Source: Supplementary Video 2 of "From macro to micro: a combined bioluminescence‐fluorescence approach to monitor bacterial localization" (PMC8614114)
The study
The authors build reporter constructs that make bacteria bioluminescent, fluorescent or both, and use them to follow the bean pathogen Pseudomonas syringae pv. phaseolicola (Pph) in leaves of common bean (Phaseolus vulgaris), from whole leaf to single cell.

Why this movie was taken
To look at individual bacteria in leaf tissue that includes vasculature. Strain Pph RJ3 carrying eYFP (an earlier strain, not one of the new dual constructs) was syringe-infiltrated at 10^6 CFU per ml into first true leaves of cultivar Tendergreen, which does not mount a hypersensitive response to this strain. Leaf discs were taken 1 day later and imaged on a confocal microscope with a 63x water objective. Single panel: cyan, Pph RJ3 cells (eYFP); red, chlorophyll autofluorescence; grey, bright field. 29 frames. The caption calls it an xyz series, so focus depth may change between frames; frame interval, z-step and scale are not given. The "clideo.com" mark is a video-editor watermark.

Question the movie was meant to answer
Where are the bacteria in the leaf tissue, and what do individual cells do from frame to frame?

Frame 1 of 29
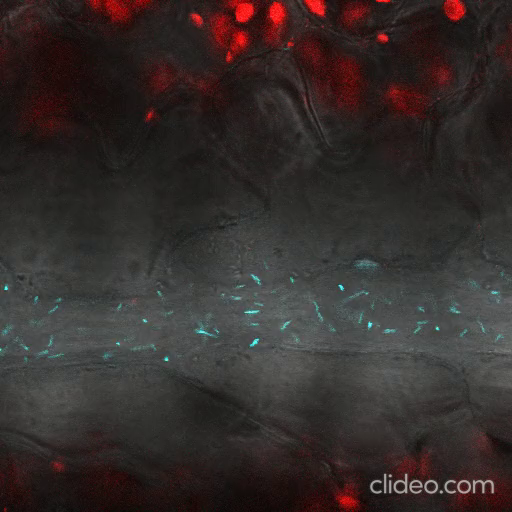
The system is a bean leaf one day into a compatible infection. Chloroplast-rich mesophyll cells flank a vein, whose long, pale cells carry few chloroplasts, so chlorophyll autofluorescence is confined here to the tissue on either side. Pph is a rod with polar flagella that normally enters through stomata or wounds and multiplies in the liquid of the intercellular spaces, part of the apoplast, where its type III effectors suppress host defence. Syringe infiltration bypassed entry. RJ3 lacks the genomic island carrying avrPphB, the effector Tendergreen recognises through R3, so no hypersensitive response follows (PMC5026161). The movie asks where the bacteria are and what each one does.

At this plane, several dozen eYFP-expressing rods occupy a long channel between wall outlines that runs along the vein, with almost none in the neighbouring cells. They are mostly separate and point in many directions, so they look like dispersed individuals rather than a packed microcolony or an attached film. The channel is probably fluid-filled. Its edges follow the rounded corners of large pale cells and open into notches between them, and no ringed or pitted wall thickening is visible, so an intercellular space fits better than a vessel lumen, though one optical section cannot settle it. Some rods are crisp, some compact, and others jagged, elongated or smeared. Swimming or drifting during the laser scan would distort them this way, though defocus could explain the fainter ones, so motility remains to be tested in later frames.

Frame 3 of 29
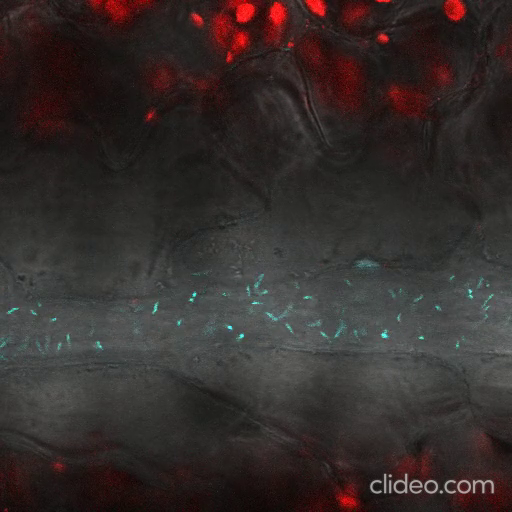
The Pph cells are moving freely in the channel. Over two frame steps almost every rod has left its place and a new arrangement has replaced it, while chloroplasts, walls and vein outlines stay put and equally sharp. A focus shift therefore cannot easily explain the turnover, which weakens defocus as the main cause of the smeared shapes.

The rods probably swim with their polar flagella. Their blurred, zigzag outlines point along and across the channel, arguing against simple flow down the vein, which should sweep cells one way. Displacement between frames is too large to match individuals, and with no frame interval, speed and any contribution from Brownian motion remain open. The population stays similarly dense and within the same walls, so the channel offers liquid to move through but confines the cells.

One broad, faint lens-shaped signal at the channel wall does not move. It could be attached bacteria or an autofluorescent plant structure.

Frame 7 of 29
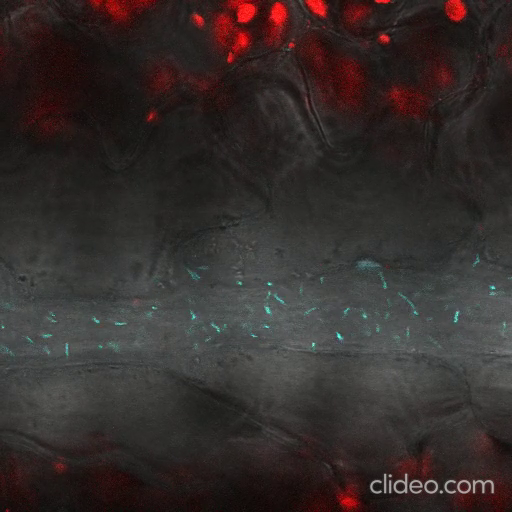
The Pph cells keep swimming, and none visibly settles. Most of their arrangement is replaced at every single frame step, so the turnover is faster than the earlier two-step comparison could show. It is not complete: perhaps a fifth of the cells have a neighbour within about one rod length in the next frame beyond what chance predicts, so some bacteria are probably slower or turning. As at the start, one or two cells leave traces about twice the usual rod length, one of them in the channel's right half below the upper wall. Each is probably one bacterium covering more than its own length while the laser scanned past it, which favours flagellar propulsion over Brownian jitter, although pairs of cells or dividing cells could explain some.

The rods reach the channel's edges and the recesses where its wall meets neighbouring cells, but no rod holds its place there, so I see no attachment or microcolony formation. Bacterial number shows no clear trend, and the traces share no common heading, so bulk flow still fits poorly. The lens-shaped body stays fixed, unlike the free rods; a plant structure now seems somewhat likelier, but attached bacteria remain possible.

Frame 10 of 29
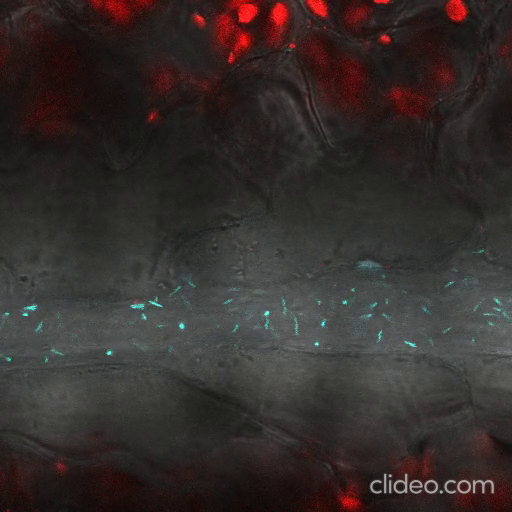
The Pph cells go on exchanging places within the channel, and they appear to move through its depth as well as along it. About a quarter of the objects, roughly ten per frame, appear as compact spots instead of rods, somewhat more than in the last frame shown. They have been present since the start in changing places, most simply because cells are seen end-on, pointing along the optical axis; small, newly divided cells are an alternative. If so, the channel is deeper than a rod is long, and bacteria can leave the focal plane as well as move within it. That would help explain why individuals cannot be followed while the plant walls stay equally sharp.

Not every cell need be equally fast. In the recess at the upper wall, a similarly tilted rod appears in the last two frames less than a rod length apart, perhaps one slowed or turning bacterium, though a replacement is possible. Most nearby rods have changed completely. No cell clearly attaches or divides, numbers stay similar, and neighbouring cells remain essentially free of bacteria. The lens-shaped body is unchanged.

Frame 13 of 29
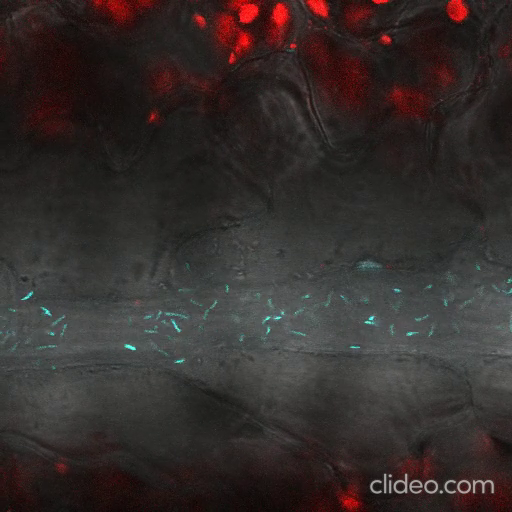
The Pph cells are still swimming, and some appear to be turning in three dimensions. Compact spots rise to about fifteen one frame into the interval, then fall by about half as more rods lie in the focal plane. A swing this large within one frame step is easier to explain by cells tilting in and out of the plane than by a subset of small, newly divided cells, though exchange with other depths could also change the mix.

One bacterium near the middle of the left half of the channel may show this turn directly. A bright spot shifts by less than a rod length in each of the first two steps, becomes a short, thick cell in the second, and is followed nearby by a tilted rod. This is probably one slow cell tipping over, though in such a dense population a replacement is possible. Most of its neighbours are replaced at each step, so speeds differ between cells.

The recesses hold different, faint rods from frame to frame, so they show no sign of retaining bacteria. Numbers and confinement to the channel are unchanged, and the lens-shaped body keeps its place and shape.

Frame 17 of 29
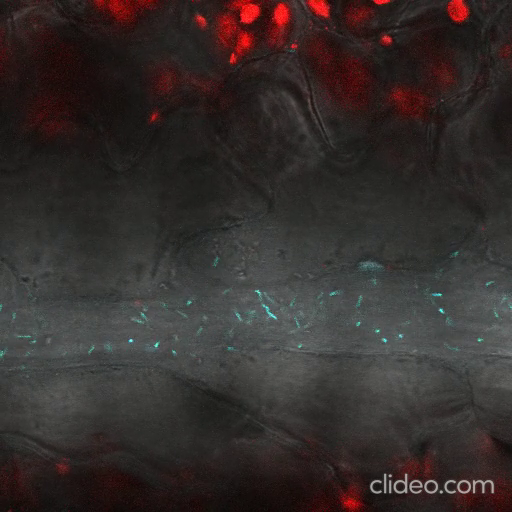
The Pph cells keep swimming, but a few now linger near walls. Close to the lower channel wall, left of centre, a bright bacterium stays within about two rod lengths over the first three frames, lying along the wall, then more upright, then flat again. Compact spots occupy nearly the same place in the next two. This is probably one slow cell tumbling or pivoting, though replacement is possible later on. In the right-hand upper recess, a rod holds almost the same position in the last two frames while its tilt reverses, so these recesses may retain cells briefly after all. The related bacterium Pseudomonas aeruginosa swims more slowly close to surfaces, with frequent pauses in some cells (PMC5155295), which would prolong such visits; I cannot call this attachment.

Elsewhere most cells still change place at each step. Mid-channel, bright rods cross or touch in the fourth frame and lie end to end as a long, bent trace in the last, so this contact is not yet broken. It could be an encounter, one smeared swimmer or separating daughter cells. Compact spots are again more numerous in the last frame, consistent with reversible tilting. Numbers dip and recover, with no lasting change.

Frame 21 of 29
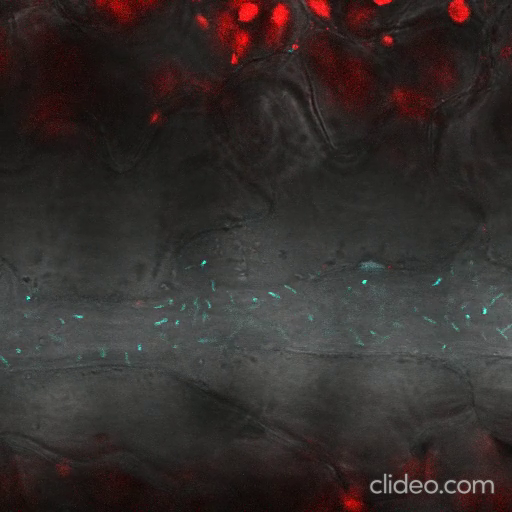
The Pph cells now show two ways of slowing down. In the upper recess left of centre, a single bacterium is visible in all five frames and is isolated enough for its identity to be fairly likely. It nearly keeps its place in the first step, jumps about two rod lengths, then shifts by roughly a rod length or less per step. It changes from rod to faint spot to short bright cell, as a tumbling cell would. The recess wall probably hinders it, though weak motility or replacement by another swimmer is possible.

Mid-channel, the touching rods stay together: several cells cross or bunch at about the same place for the first three frames, changing arrangement each time. Only separate rods remain in the fourth, and few in the last. This looks like loose, short-lived crowding rather than a growing microcolony, though separating daughter cells could contribute. The right-hand recess briefly holds two or three rods, then ends with only faint signal, so any retention there was brief. Elsewhere swimming continues.

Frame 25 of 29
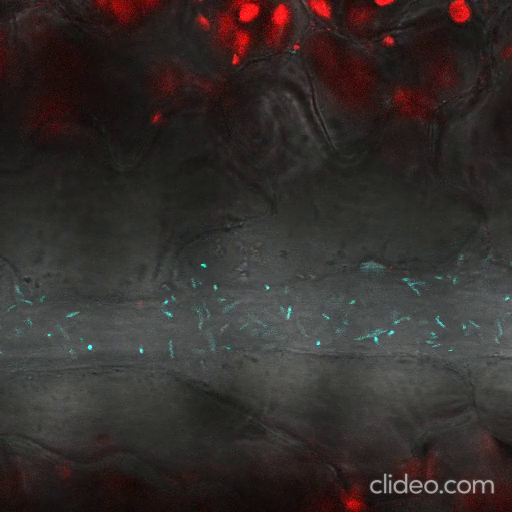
One Pph cell now looks retained rather than merely slowed, while the rest of the population keeps swimming. In the upper recess left of centre, a bacterium is visible in all five frames, shifting back and forth by less than a rod length and ending close to where it began. With the earlier interval, that makes nine consecutive frames of occupancy. The cell is probably trapped or loosely tethered at the wall; successive visitors remain possible, because other bacteria have entered this recess before, and this alone does not show firm attachment.

In the right-hand upper recess, small bright cells hold nearly the same place for two frames, then leave only faint signal. In the upper right of the channel, two closely spaced rods touch in a V one frame later. Apart-then-touching fits an encounter better than a division. Long, curved, faint traces elsewhere again suggest fast swimmers crossing during the scan. Bacterial numbers show no clear change. The lens-shaped body keeps its place but has dimmed by about a quarter since the start, while the brightest swimmers have not, probably because a fixed object is bleached by every scan or because focus drifts slightly.

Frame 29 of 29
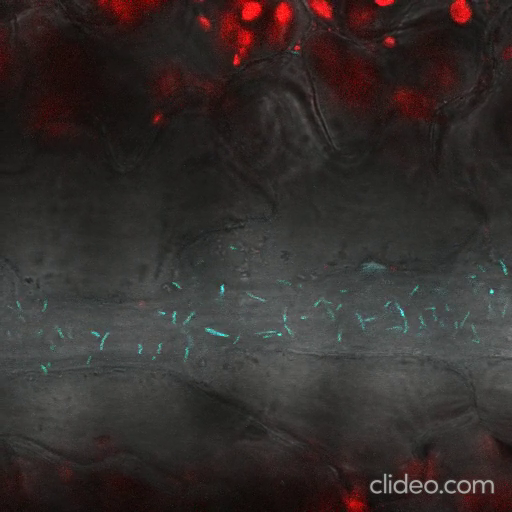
The Pph population ends the movie still swimming, and even the recess cell I called retained probably came loose. That bacterium, in the upper recess left of centre, moves less than a rod length in the first step. Two cells are then present, and either could be the original. One crosses the recess, finishing small and faint two to three rod lengths away; the other shifts about a rod length per step toward the channel. Either way the old place is empty of any bright cell at the end. One frame earlier, another bacterium briefly reaches the recess's far end. The recess therefore looks like a liquid pocket open to visitors, so my earlier long occupancy may have been slow turnover rather than tethering.

In the channel, one bright rod in the right half shortens to a compact shape almost in place, probably by tilting. The last frame shows mostly in-plane rods, several touching, but no lasting cluster forms.

Across the movie, Pph stays mostly dispersed and motile within this vein-side channel. Its notches between rounded cells favour an intercellular space over a xylem vessel, without proving it. The unmoving lens-shaped body, now about 30% dimmer than at the start, is probably plant material.

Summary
Pph, a flagellated bean pathogen, multiplies in intercellular fluid of the leaf, where known type III effectors suppress defence. RJ3 lacks the island carrying avrPphB, so Tendergreen gives no hypersensitive response (PMC5026161). One day after infiltration, several dozen eYFP-expressing rods occupy a channel along a vein (frame 1). They are mostly separate and point in many directions. By frame 3 nearly all have changed place while plant walls and chloroplasts barely shift. Most turn over at every later step, but perhaps a fifth stay within about a rod length per frame more often than chance predicts. Traces about twice a rod's length (frames 1, 7), and headings along and across the channel with no common displacement, favour flagellar swimming over bulk flow or diffusion alone. Compact spots occur throughout, peaking at frame 11 and about halving by frame 12, probably because cells tilt through the depth of the liquid. From frames 13 to 29 a few cells linger near walls or in recesses. Rods bunch mid-channel in frames 16–19 and then separate. At frame 29 the population is still dispersed, with no clear change in number. Times can only be given as frame numbers.

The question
The movie answers the question partly. Nearly all the bacteria lie in the vein-side channel, and flanking cells appear essentially free of them at this plane (frames 1, 13, 29). Individuals move, reorient, slow near walls and briefly meet. Frames 1–3 and 3–7 show the turnover best; frames 17–29 show lingering in recesses. I saw no clear division, firm attachment or microcolony growth. The channel follows rounded cell corners, opens into notches between cells and shows no vessel-type wall thickening, so it is more likely an intercellular space than a xylem lumen, though one section cannot prove it. In the paper's other movie, 3 days after inoculation, the same strain packs irregular spaces in the vein's collenchyma, so this dispersed state may precede dense growth. Without frame interval or scale, speeds cannot be given, and possible focus changes plus dense, fast swimmers prevent reliable tracking of most cells.

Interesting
1. An upper wall recess is occupied for nine consecutive frames (17–25), after scattered visitors in frames 4–16, and its bright occupant has left that place by frame 29. Such pockets could prolong wall contact before attachment. Retention of one cell is uncertain; successive visitors could explain it. Fast volumetric tracking of sparsely labelled bacteria, with a flagellar mutant as control, would test this.

2. A faint eYFP-channel speck sits at a wall junction between mesophyll cells from frame 1, moving only with the tissue, and is brightest around frames 18–26. Unlike the channel bacteria it never swims. It could be a bacterium lodged in a narrow intercellular space. My confidence is low, because wall autofluorescence with slow focus drift could produce it. Spectral imaging, z-stacks and uninfected discs would help.

3. The lens-shaped body stays on the channel wall throughout, drifting only with the tissue, with a tiny chlorophyll spot beside it from the first frames. It dims by about 30% over the movie while the brightest swimmers do not, as a fixed object bleached by every scan would, though focus drift could contribute. It is probably plant material, perhaps a nucleus or plastid, so a living cell may border the channel. My confidence is moderate for plant origin and low for identity; bleaching alone would not exclude attached bacteria. DNA and wall stains plus spectral controls would test it.

